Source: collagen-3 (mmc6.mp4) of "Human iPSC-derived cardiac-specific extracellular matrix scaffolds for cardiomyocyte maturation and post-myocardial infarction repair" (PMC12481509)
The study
The authors grow human cardiac or dermal fibroblasts as aligned sheets, remove the cells to leave ECM sheets, and culture cardiomyocytes made from human induced pluripotent stem cells (line DF19-9-11T.H) on them. They compare three ECM types with collagen-I-coated cover glass.

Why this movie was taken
It is one of a set recorded after 7 days of culture to measure contraction by tracking image texture between a reference and later frames. By its label this is the third recording of the collagen-I-coated cover glass condition, with no ECM sheet. Single panel; the frames look like grey transmitted light with no fluorescent marker, although the methods call the videos confocal. No clock or scale bar is visible in the supplied frames. The methods give an analysed field of 704 by 532 µm and about 400 images per video; whether this applies to this file is unsure. Frame interval is not stated.

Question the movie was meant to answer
Do the cells on this surface move, and if so where, how much, in what direction, and with what timing?

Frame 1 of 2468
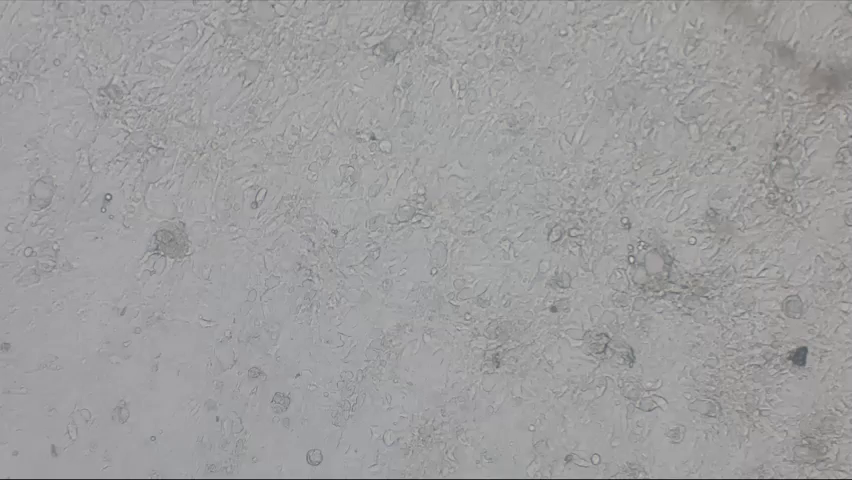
Cardiomyocytes made from human induced pluripotent stem cells have spent a week on rigid, collagen-I-coated glass, gripping it mainly through integrins. In such cells generally, an action potential opens L-type calcium channels, the entering calcium releases more from the sarcoplasmic reticulum, and calcium binding to troponin lets myosin pull on actin. Gap junctions can pass excitation between touching cells, so a connected sheet may beat together while isolated groups keep their own rhythm. Stiff glass resists shortening, and a collagen coating without aligned fibres gives cells little reason to share one pulling axis. The recording asks whether these cells shorten, where, in which direction and how synchronously.

Here the cells form a low, spread layer, visible only through their weak refraction. Flattened, elongated cells lie side by side in local patches, several on a shared diagonal, but no single axis runs through the whole culture. Outlines are sparser toward one lower side, where the layer is probably thinner, though focus could contribute. Scattered rounded cells and compact granular clusters, one surrounding a clear, vacuole-like space, are probably loosely attached or dying cells and small aggregates. Sarcomeres are not resolved, and one frame cannot show whether any cell is contracting, or its phase if it is.

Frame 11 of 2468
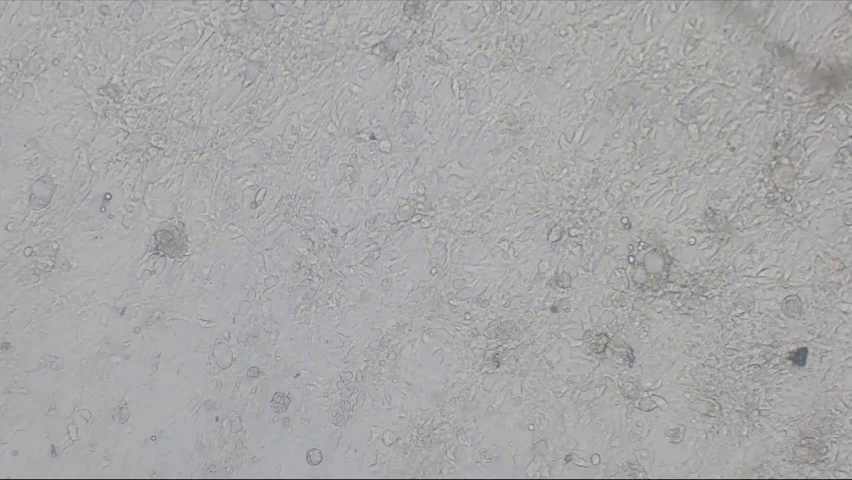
The cardiomyocytes relax from a contraction in these ten frames. When the recording opens, the large oval cell at the edge of the sparser area lies about a thirtieth of its own width away from its resting place, and the sparser layer beside it is pulled the opposite way. By frame 11 both have slid back, as has a patch of small cells between the two vacuole-bearing clusters on the right. In such cells relaxation follows when calcium is pumped back into the sarcoplasmic reticulum, crossbridges detach and the stretched layer recoils. The dense granular cluster barely moves, so the motion is local, opposed and too small to notice as a change in the layer's architecture.

More outlines also appear in the sparser area, including the oval cell, barely visible before. The picture brightens and gains detail over these frames, so this is better image quality and not cells spreading or arriving. Flat cells therefore occupy at least part of the area I took to be thin.

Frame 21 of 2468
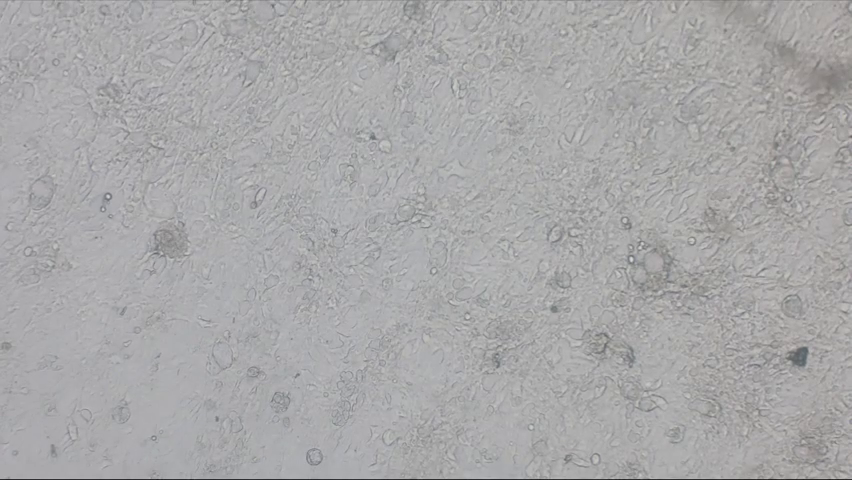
The cardiomyocyte layer rests between contractions over this interval, with no further shortening or recoil. In the middle of the culture, rounded cells, a star-shaped spread cell and a compact granular cluster keep the same spacing throughout. The large oval cell, which had just slid back, also stays in place. This is the pause in which calcium is low, crossbridges are mostly detached and the anchored layer sits at its passive shape. A pause of at least ten frames with no creep shows that the preceding relaxation was complete and that the adhesions to glass set a definite resting position.

A faint round outline beside an elongated cell becomes clearer without either cell shifting, more likely recovered image detail than a change in cell shape. Outlines cannot tell whether a pacemaker depolarisation is building during the pause.

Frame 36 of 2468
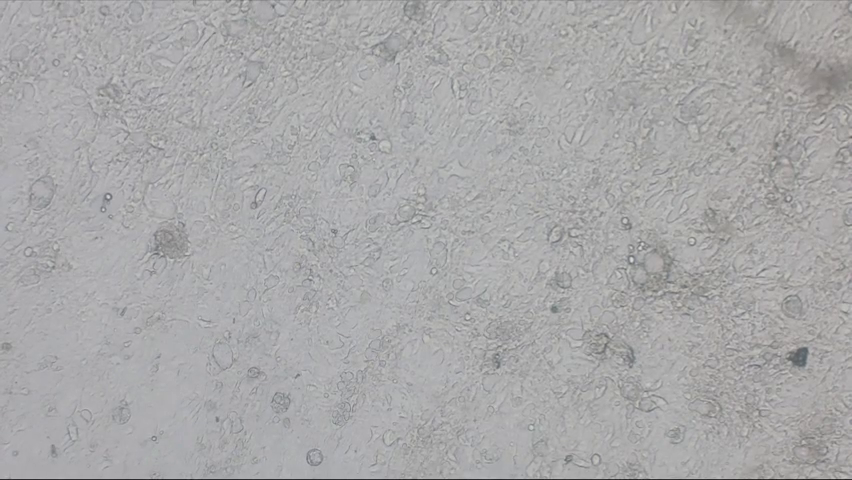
The whole culture shifts and begins to return within these fifteen frames, but the cells themselves stay at rest. Around frames 26 to 31 every cluster, rounded cell and flat outline is carried the same way, by about as much as the oval cell slid during the contraction, with a very slight common rotation. Spacings do not change. The dense granular cluster, the curved outlines fanning from its edge, the large oval cell and the mulberry-like rounded cell hold their relative positions.

Contracting cells on a fixed surface should draw some neighbours together and stretch others, so this shared motion is not shortening in the visible layer. Probably the cover glass, dish or microscope moved as a unit, although tissue outside the field could have tugged the glass. The outlines fanning from the cluster suggest it is anchored to the layer, so it can report local pulls once the common motion is set aside.

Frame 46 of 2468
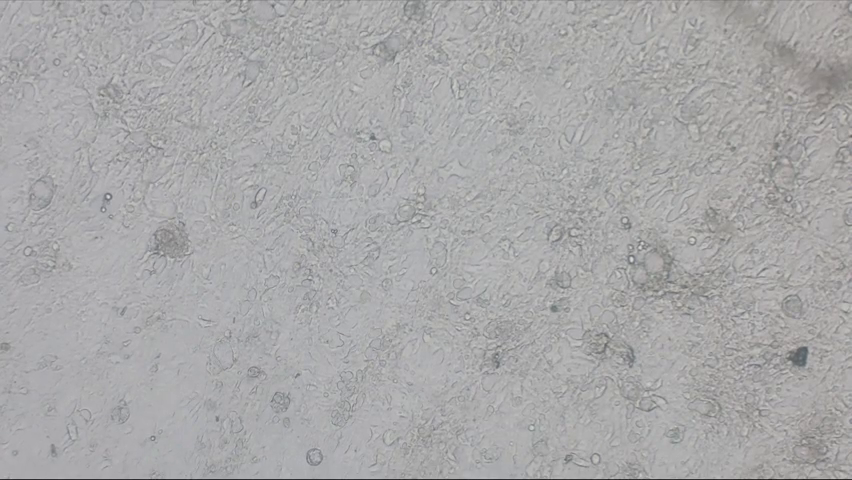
The cardiomyocytes contract again, with the twitch under way by frame 41 and still developing at frame 46. The large oval cell slides about a fiftieth of its width toward one side while the sparser layer beside it is drawn the other way. On the right side of the culture, the patch of small cells between the two vacuole-bearing clusters moves by a similar distance, whereas the folded aggregate with its hooked extension hardly moves. In these cells such a twitch normally follows an action potential and calcium release, with myosin pulling through integrin adhesions.

Neighbouring patches are pulled in opposite directions because the glass keeps the layer as a whole from shortening. One patch can shorten only by stretching the next. The oval cell's border also fades as it moves, so that fading accompanies the beat and is not a purely stationary loss of detail.

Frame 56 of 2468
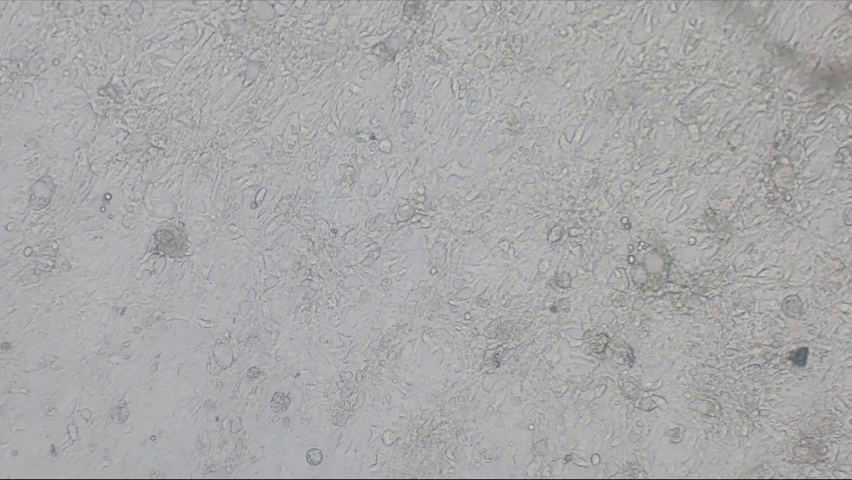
The cardiomyocytes reach the peak of this contraction near frame 51 and are relaxing by frame 56. On the right side of the culture, the two granular clusters with clear, vacuole-like spaces hold their separation almost exactly, but a patch of small cells between them is drawn sideways and then falls back. The force there acts on the flat layer, while the clusters serve more as fixed posts than as pullers. At the peak the large oval cell has slid about a thirtieth of its width and the sparser layer has moved the opposite way, so the strip between them is stretched by about one percent.

Both start back without overshoot, which fits active shortening followed by calcium removal and elastic recoil against the adhesions. The oval cell's outline sharpens again as it slows, so the change in its border belongs partly to the movement.

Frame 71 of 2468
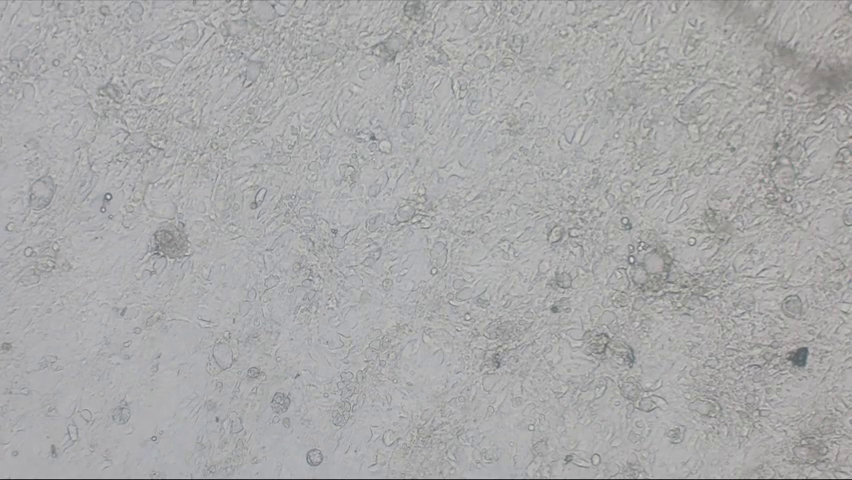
The cardiomyocytes finish relaxing by frame 61 and then rest, while the whole culture makes another shared excursion. In the patch where neighbouring cells lie along a diagonal, the dense granular cluster, the narrow oval cell with a small round body at its tip, and the tiny paired spheres are all carried together around frames 61 to 66 and are returning by frame 71. Their spacing does not change, so this common motion is not a contraction of the patch.

The contraction and the shared excursion now look like separate events. The beat around frames 41 to 56 deformed the layer with little common shift, and the excursion at frames 61 to 66 shifts the layer without deforming it. Active force in the visible cells explains the first. Movement of the glass, dish or microscope probably explains the second, though its source lies outside the picture.

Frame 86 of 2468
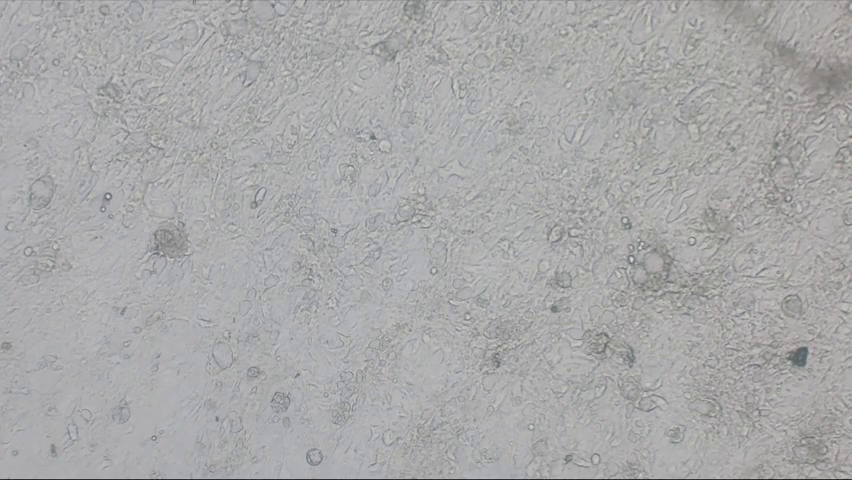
The cardiomyocytes rest through these fifteen frames, in the pause after the contraction that peaked near frame 51. A broad, pale, thin-edged cell lies directly against the dense granular cluster, and its soft border keeps its shape and spacing, as do the processes fanning from the cluster's other side and the branched cell farther up. The shared excursion of the culture dies away over the same frames without changing these distances.

The layer shows no slow creep toward the cluster, so any resting tension, from cardiomyocytes or from non-muscle cells that may be mixed in, is probably balanced by adhesion to the glass. The pause lasts at least twenty-five frames, roughly twice as long as a contraction is raised, so the cells spend most of each cycle relaxed. If this is ordinary video speed, that is close to a second of rest, plausible for a slow spontaneous pacemaker in such cells.

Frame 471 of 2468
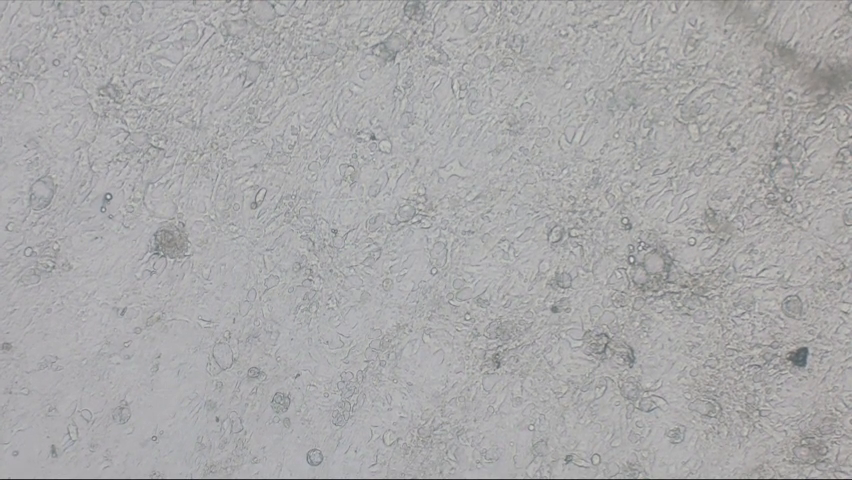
The cardiomyocytes beat steadily across this longer gap, about nine times since the previous frame, and the last beat peaks near frame 446. The large oval cell again slides about a thirtieth of its width and is back by frame 456. The mulberry-like rounded cell shifts slightly the opposite way, while the dense granular cluster moves much less. Contractions start about every 44 frames. At ordinary video speed that is one every 1.5 seconds, or about 41 per minute.

The shared excursion of the whole culture also recurs, and here it comes around frames 456 to 466, after the cells have relaxed. The layer returns to the same resting shape each time, as expected when adhesions to rigid glass fix the cells' positions and each beat is only elastic strain. Over about 13 seconds at that speed, no visible migration or matrix remodelling occurs.

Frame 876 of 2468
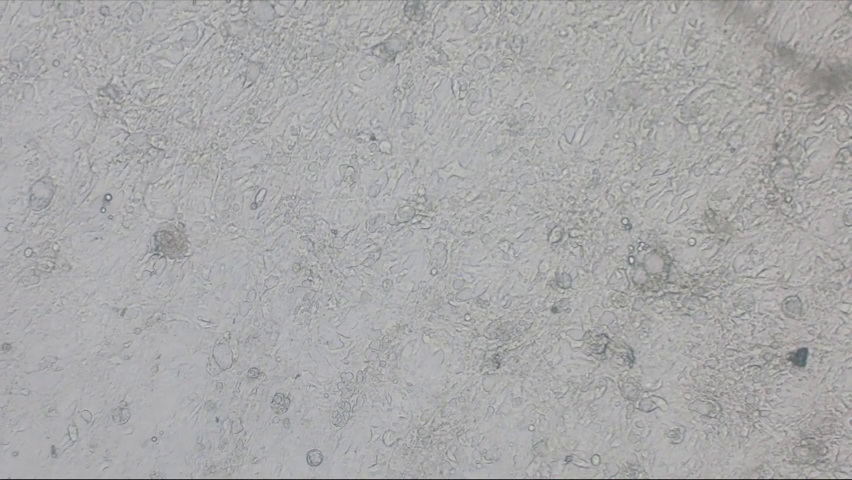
The cardiomyocytes keep the same rhythm, with about nine more contractions since the previous frame and one peaking at frames 851 to 861. The large oval cell slides and returns by the same amount as before, and the small cells between the vacuole-bearing clusters are drawn aside and released. The dense granular cluster, the narrow oval cell with its terminal body and the mulberry-like rounded cell move much less. The source of the pull is therefore in the flat layer around them, with no single contractile focus.

Such cells generally fire without an external stimulus. Many patch-clamp studies link this to very little inward-rectifier potassium current (PMC4315032), although near-adult values have also been measured (PMC5918194). The steady rhythm fits spontaneous pacemaking, but the movie reports movement and not voltage. The shared excursion of the culture now falls before and after the beat, showing that it keeps its own time.

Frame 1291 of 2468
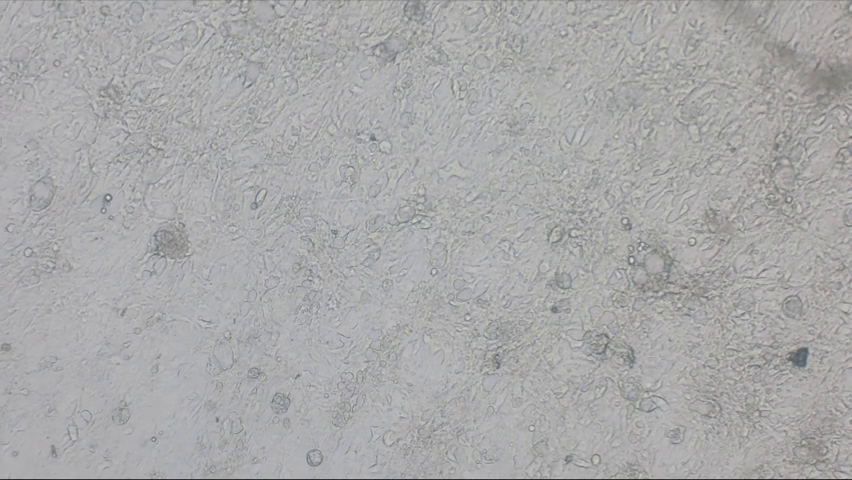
The cardiomyocytes continue to beat, contracting at frames 1251 to 1256, resting, and starting the next contraction in the present frame. The large oval cell shows it best. It slides to its usual limit, returns, and by frame 1291 has again covered roughly a third of that distance. Its outline also softens and sharpens through the cycle, partly because it moves. The dense granular cluster and its fanning processes move only slightly.

About ten contractions have begun since the previous frame, still about every 44 frames, with no weakening. Glass is vastly stiffer than heart muscle, so these cells develop force with displacements far smaller than a cell width, but the contraction is not strictly isometric. Each beat leaves no lasting strain because the adhesions restore the resting shape. The beat starting now overlaps the shared excursion of the culture, so the two motions add in the raw frames.

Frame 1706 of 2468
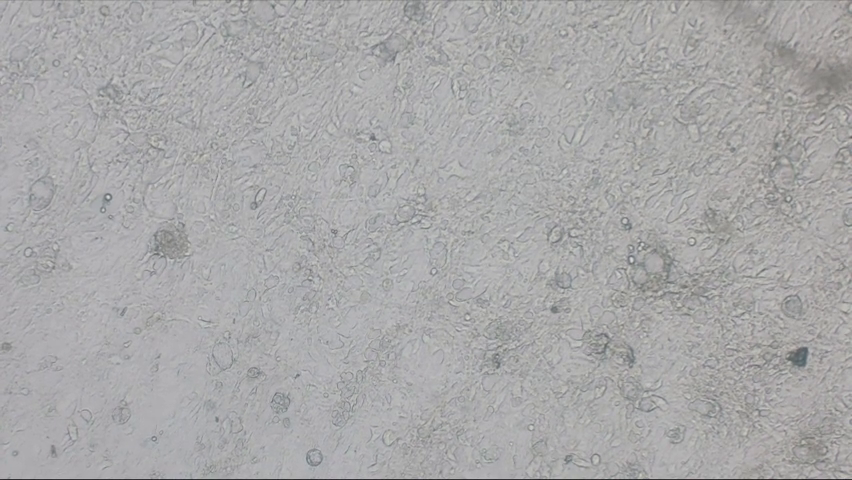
The cardiomyocytes contract again at frames 1676 to 1686 and are at rest by frame 1706, about the ninth beat since the previous frame. The large oval cell and the sparser layer move apart and return, while the dense granular cluster and the pale cell against it shift only slightly. The tiny paired spheres move about a quarter as far as the oval cell, together with the layer beneath them, and come back each time. They are therefore probably stuck to the layer and act as passive markers of it.

A few beats in this stretch follow each other after about 35 frames instead of 44. The shared excursions of the culture shorten their spacing over the same frames, so skipped video frames are more likely than a brief rise in pacemaker rate. Otherwise the rhythm, the size of the pull and the resting shape are unchanged.

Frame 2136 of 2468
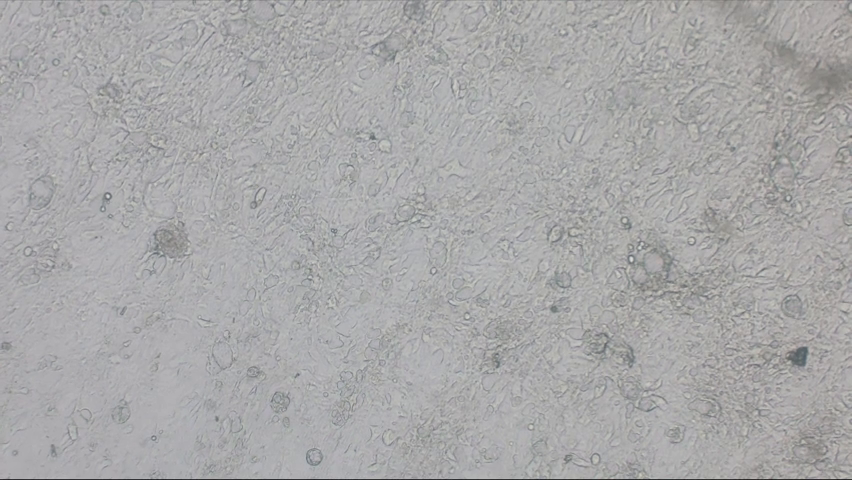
The cardiomyocytes draw the dense granular cluster and the smaller cluster up the diagonal from it slightly together at each beat, seen twice here, at frames 2091 and 2126. The separation shortens by about half a percent, mostly because the smaller cluster moves, and recovers fully by frame 2136. The elongated cells between them share this axis, so their pulls probably add along it, while the adhesions and glass keep the shortening small.

About ten contractions have begun since the previous frame, of the same size as before. The cells show no progressive rounding, blebbing or retraction from their neighbours, so the layer sustains this repeated load without visible loss of adhesion. That does not prove that every cell is healthy or that every cell contracts, because some may only be towed. Calcium imaging or troponin staining would be needed to separate active from passive cells.

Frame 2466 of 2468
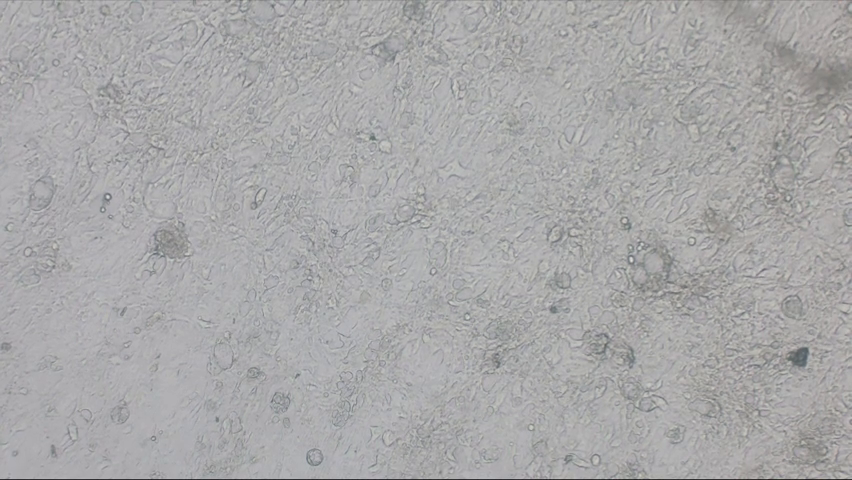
The cardiomyocytes are still beating as the recording ends, with contractions near frames 2421 and 2461, and the large oval cell is on its way back from the second in this frame. Resting positions match those at the start to within about a tenth of the oval cell's beat movement. The layer has neither crept nor torn. About 57 contractions occurred in all, about 44 frames apart and of nearly constant size, or about 41 per minute at ordinary video speed.

The pull is local and two-sided. Some patches shorten by one to two percent while neighbours stretch by as much, so the layer as a whole does not shorten. The dense granular cluster, its processes, the pale cell and the paired spheres move little. The shared excursions of the culture also continue and now overlap the beat. This recording alone cannot show how the glass or the collagen coating changes contraction; that needs comparison with the ECM sheets.

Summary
Week-old human stem-cell-derived cardiomyocytes beat throughout this recording on collagen-coated glass. From frame 1 to 2466, about 82 seconds if this is ordinary video speed, the layer contracts about 57 times, one beat every 44 frames or so. Each beat rises quickly, stays raised for about 14 frames and relaxes fully. In such cells an action potential generally raises calcium, myosin pulls on actin, and integrin adhesions pass the force to the glass. The glass lets patches shorten only by stretching their neighbours, so the layer keeps its overall size and shows no net migration or retraction.

A second motion is superimposed. The whole culture shifts as one, with almost no deformation, about every 40 frames. Its timing slides steadily past the beat, so it is not the visible cells' contraction. It also dominates the kymograph, because the dark body near the right margin moves mainly with this shared excursion and only slightly with the beat. Movement of the glass, dish or microscope is the likely source, though tissue outside the field tugging the glass is not excluded.

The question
Yes, the cells move. Where: across most of the field, strongest at the large oval cell, in the sparser layer beside it and in patches of the flat layer on the right; the dense cluster and vacuole-bearing aggregates move least. How much: up to about a thirtieth of the oval cell's width, with local shortening and stretching of one to two percent. Direction: opposed from patch to patch and nearly cancelling, with a moderate preference for one line about 20 degrees from the field's long side. Timing: one shared rhythm, with most patches together to within a few frames; finer delays, and any spreading wave, are not resolved. At ordinary video speed the rate is about 41 beats per minute. Frames 36, 51 and 61 show rest, peak and return. The frame interval and scale are not given, so seconds are conditional and distances in micrometres cannot be stated.

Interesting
First, shortening and stretching patches alternate in one common beat. Confidence in the pattern is high. On rigid surfaces, other monolayers of such cells also move unevenly despite uniform action potentials, and a model explains it by stronger cells stretching weaker neighbours (PMC9299844). Calcium imaging with displacement maps, or a soft gel in place of glass, would test that here.

Second, two rhythms run independently, about 44 and 40 frames apart. Confidence is high that they are separate, low on the source of the second. The other two collagen recordings also beat locally, about every 56 frames, without a whole-field shift of this size. Texture tracking against a fixed reference would add the shared shift to the beat and overstate contraction unless it is removed. Filming a fiducial mark on the glass, or blocking myosin with blebbistatin, would identify it.

Third, granular clusters that enclose clear spaces hold nearly still while the layer around them is pulled. They may be vacuolated, stressed cells or aggregates around fluid-filled cavities, and may be firmly anchored or simply not contractile. Confidence in the stillness is high, in its cause low. Viability dyes, membrane labelling and troponin staining would distinguish these.

